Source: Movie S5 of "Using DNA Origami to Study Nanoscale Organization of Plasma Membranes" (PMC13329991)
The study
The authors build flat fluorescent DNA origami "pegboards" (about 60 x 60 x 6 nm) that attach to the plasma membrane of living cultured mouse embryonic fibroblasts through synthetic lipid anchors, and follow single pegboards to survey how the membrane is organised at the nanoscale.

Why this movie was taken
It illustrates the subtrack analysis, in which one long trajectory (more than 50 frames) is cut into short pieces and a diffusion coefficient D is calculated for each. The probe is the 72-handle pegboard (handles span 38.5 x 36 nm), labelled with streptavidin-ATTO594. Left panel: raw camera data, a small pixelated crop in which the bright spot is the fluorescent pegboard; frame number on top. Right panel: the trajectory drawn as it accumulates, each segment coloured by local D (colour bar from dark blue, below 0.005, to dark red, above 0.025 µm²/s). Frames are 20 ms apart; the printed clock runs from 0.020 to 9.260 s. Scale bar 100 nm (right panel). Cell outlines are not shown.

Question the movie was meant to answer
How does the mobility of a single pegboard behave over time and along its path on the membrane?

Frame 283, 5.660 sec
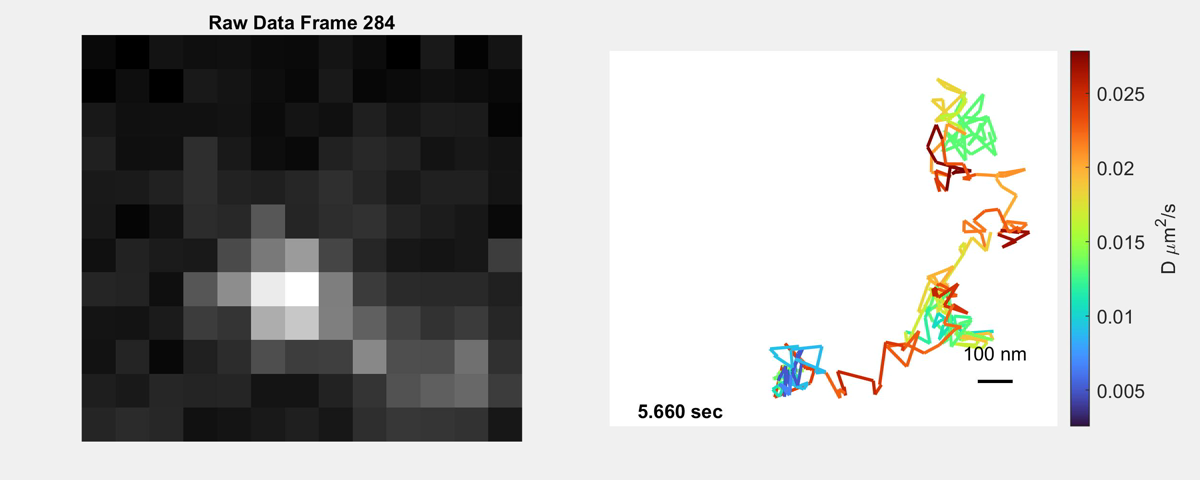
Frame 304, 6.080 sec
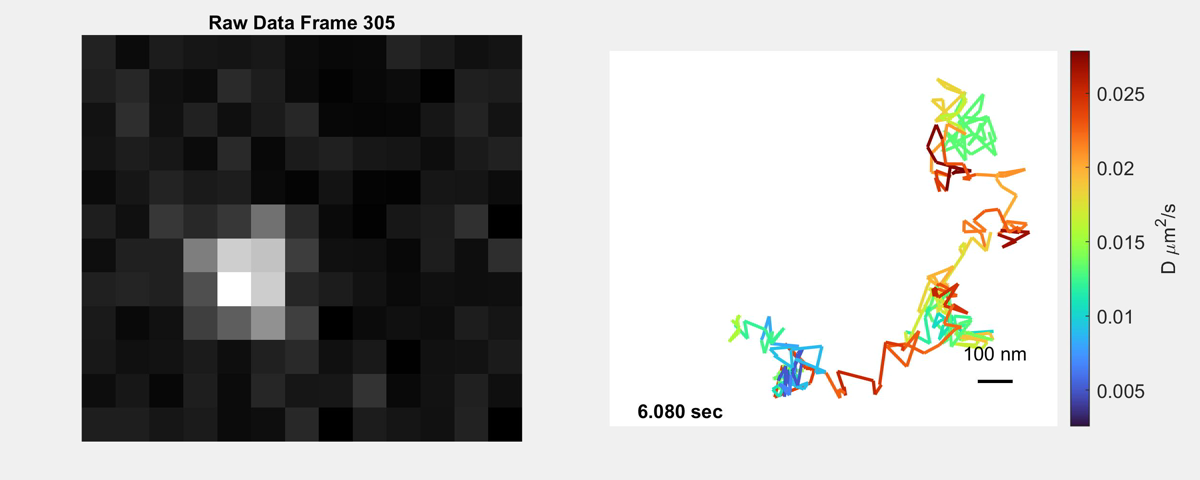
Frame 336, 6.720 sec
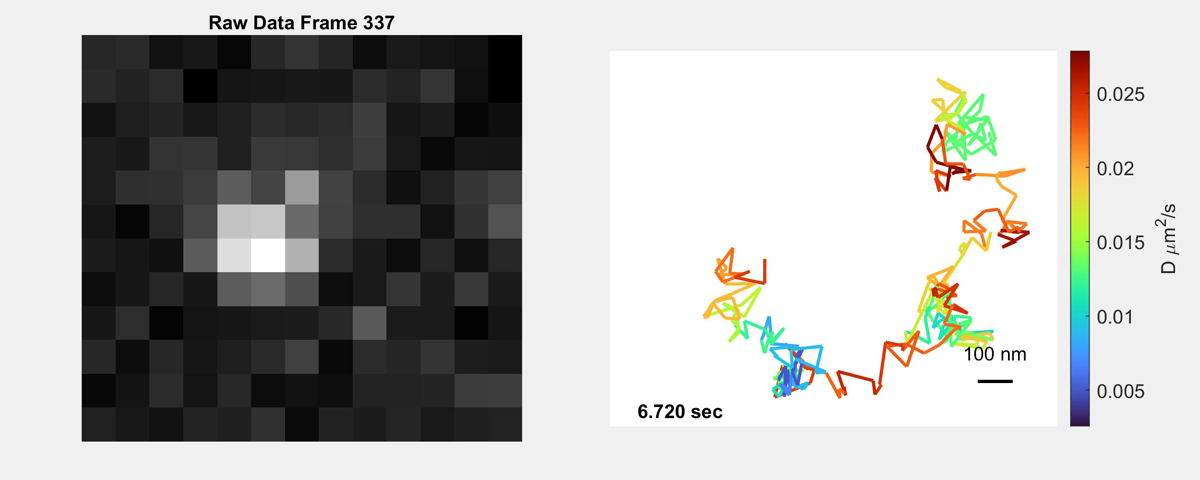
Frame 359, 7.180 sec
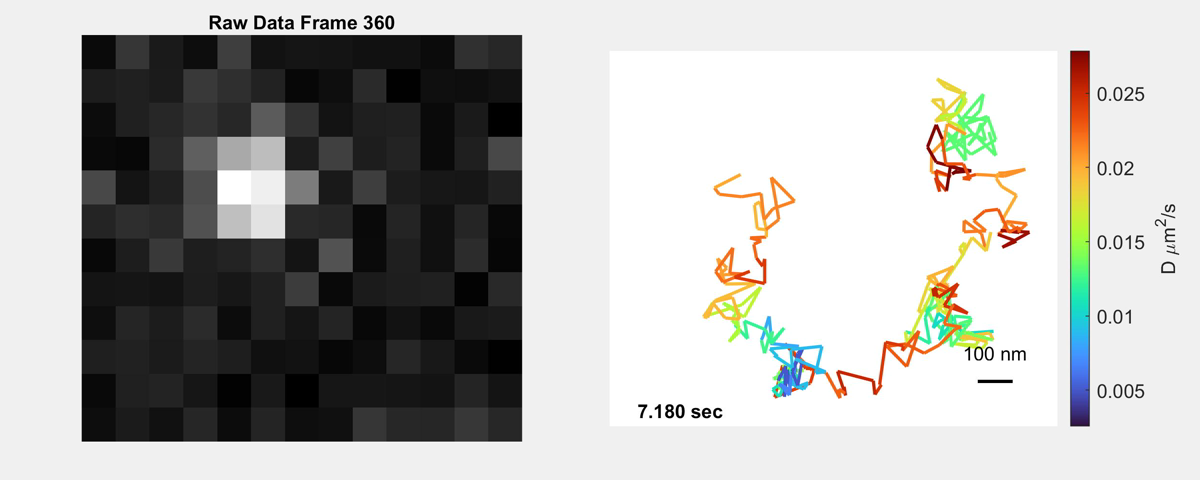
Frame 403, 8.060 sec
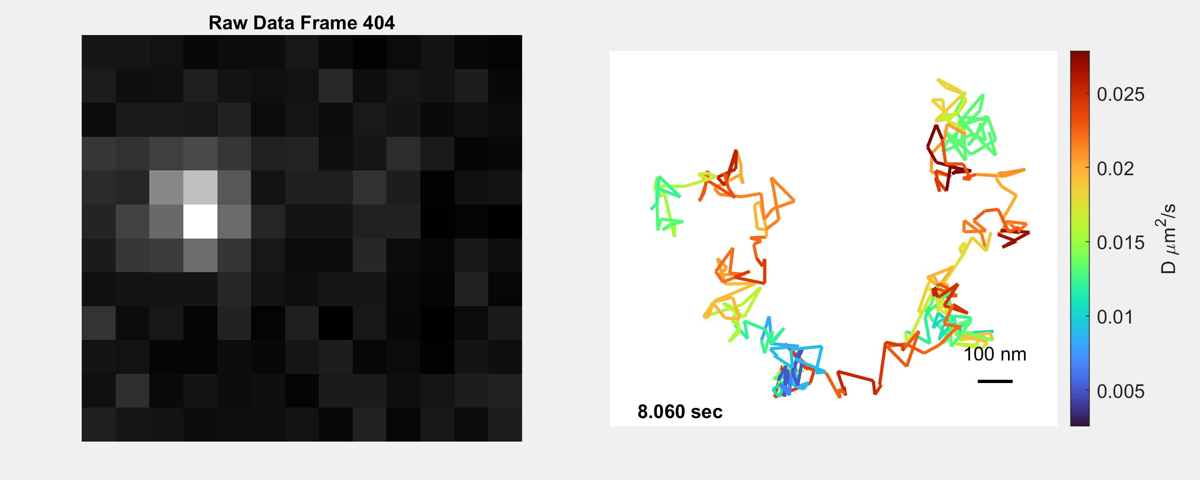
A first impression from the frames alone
Frame-to-frame steps stay near 50-60 nm while D changes about tenfold: a rattling cage, or full arrest hidden by localization error. Seen: the 20 ms steps are about 50-54 nm in the slow patches and about 50-60 nm during the runs, although assigned D spans about 0.003-0.028. The notes favoured rattling in a corral or on a flexible tether. A simpler reading should be tested first. A static error of about 25 nm per axis would by itself give steps near 50 nm. Adding diffusion at about 0.025 µm²/s with 20 ms exposure blur would lengthen them only to about 60 nm. The same error would spread 20 positions of an immobile particle over about 90 nm and 70 positions over about 120 nm, close to the patch sizes, except for the longer axis of the last patch. The pegboard could therefore be nearly immobilized in the patches, which is biologically different from moving freely inside a cage. Against pure noise, the spread was noted to level off over 40-60 ms instead of at once.

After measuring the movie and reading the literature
Slow patch: rattling in place, not arrest
In one filmed track on a living cell, a DNA raft that seems nearly stopped in its last slow patch is still jiggling within a small area, shifting per frame almost as much as when it travels and clearly more than measurement error allows.

The question was whether a DNA pegboard on a fibroblast membrane is stopped in the slow patches of Movie S5 or still moves within a small cage. The first reader saw that 20 ms steps hardly change while plotted D falls tenfold, and proposed that a 25 nm error could hide full arrest.

I recovered the path twice, from the drawn line and from the raw camera spot. The observation holds in part. Steps are 38-41 nm in the patches and 41-45 nm in the long runs, and step does not correlate significantly with D. The slow/run ratio is 0.92-0.93 with an interval of about 0.77-1.08, so a modest drop is possible. The quoted 50-60 nm was too high.

Hidden arrest is not supported. Noise resampling gives about 13 nm error per axis. An immobile spot planted in the real frames of the last patch stepped at most 29 nm in 60 repeats; the pegboard stepped 41-43 nm. Its positions are correlated in time (p 0.003-0.004), and this survives removal of frames with passing neighbours (p 0.003-0.022). The MSD climbs about 1.5-fold or more over two frames and then levels. The first patch also exceeds all planted repeats, but it is too short to show a plateau or reject noise in order.

Caging in the last patch is the best inference, not a direct sight. A doubled local error plus slow drift is only 2-4 AIC units behind, and relaxation is about as fast as the frame. Cause is untested: no glass-fixed pegboards or faster frames were available.

Other movies are mixed. In S3, 9 of 10 compact windows step above 35 nm. In S4, the same 72-handle design, only 1 of 4 does; the rest look like slow drift, and one S4 control spot also drifts. I therefore claim this for one patch of one track only.

The near-equal steps have an ordinary explanation (inference). The authors' D is the slope of the first four MSD points, so a plateau lowers it whether or not local motion slows. Here the colour change mainly marks confinement.

Figure 3 plots this track and pools 'immobile + confined', with sigma 33 nm. Figures 1, 2 and 4 separate those classes for whole tracks, and Figs S3 and S4 show back-turning in confined tracks. None tests arrest against rattling within a patch. The nearest opened work fits trapped membrane probes as rattling in wells. What is left is a modest new case.

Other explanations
1. Full arrest hidden by about 25 nm static error: rejected for B (0 of 60 planted spots; order test); about 5%. The authors quote 33.8 nm (79.6/2.355), which would allow it, but the tightest spots in S3 scatter by 11-15 x 17-19 nm even at lower SNR in the same pipeline.
2. Error of 27-33 nm peculiar to B plus slow drift (D about 0.001-0.002): only 2-4 AIC units behind a cage per axis, so not excluded. It needs the error to double while SNR (18 against 20) and spot width hardly change. About 12%.
3. Dye blinking or a second emitter: y does not correlate with brightness (rho 0.11, p=0.44) or width (rho -0.17, p=0.24). Low power. About 5%.
4. Passing neighbours: tested by exclusion and in the neighbour-free stretch k 420-448; step 39-41 nm and p 0.002-0.015 persist. About 1%.
5. The membrane moving under a fixed pegboard: not separable here from caged motion.

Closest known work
PMC13329991 (source, opened): same track and D trace; pools the two states within subtracks.
PMC6226389 (nearest, opened at passages): Slator & Burroughs fit free diffusion alternating with a harmonic well to gold-tagged GM1 in model membranes; wells of mean radius 18 nm, mean trapping 24 ms. Same: a multivalent membrane probe rattling while trapped. Differs: model bilayer, iSCAT. Left as new: one DNA origami track on a living cell where plotted D falls tenfold with little change in 20 ms step.
PMC13056362 (opened at passages): aTrack likelihood test; says tight confinement and immobility can be indistinguishable.
PMC12597221 (opened at passages): iSCAT lipid tracking in Ptk2 cells; warns that static error underestimates dynamic error, a caution that applies to my 13 nm.
PMC6086833, PMC5691105 (abstracts only): receptor confinement in nanodomains of about 36 nm radius; transient immobilization of GPI-anchored proteins.

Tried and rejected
First stationary-spot tracker returned nothing; rewritten. Against my reading: among 11 static-like control windows (SNR 15-23), the 3 from one S4 spot have x ratios 0.39-0.65, so a ratio below 1 also arises from slow drift and is not by itself proof of a cage; their steps are 26-29 nm, well below patch B. The 8 in S3 give 0.75-1.46. One patch-A planted repeat can reach ratios as low as 0.45-0.66 by chance, so order tests in A are weak. One run axis did not reach p<0.05 in the drawn path (0.092). Elongated cage: not robust. Image lag: background lag-1 correlation 0.05. Repeated frames: none.

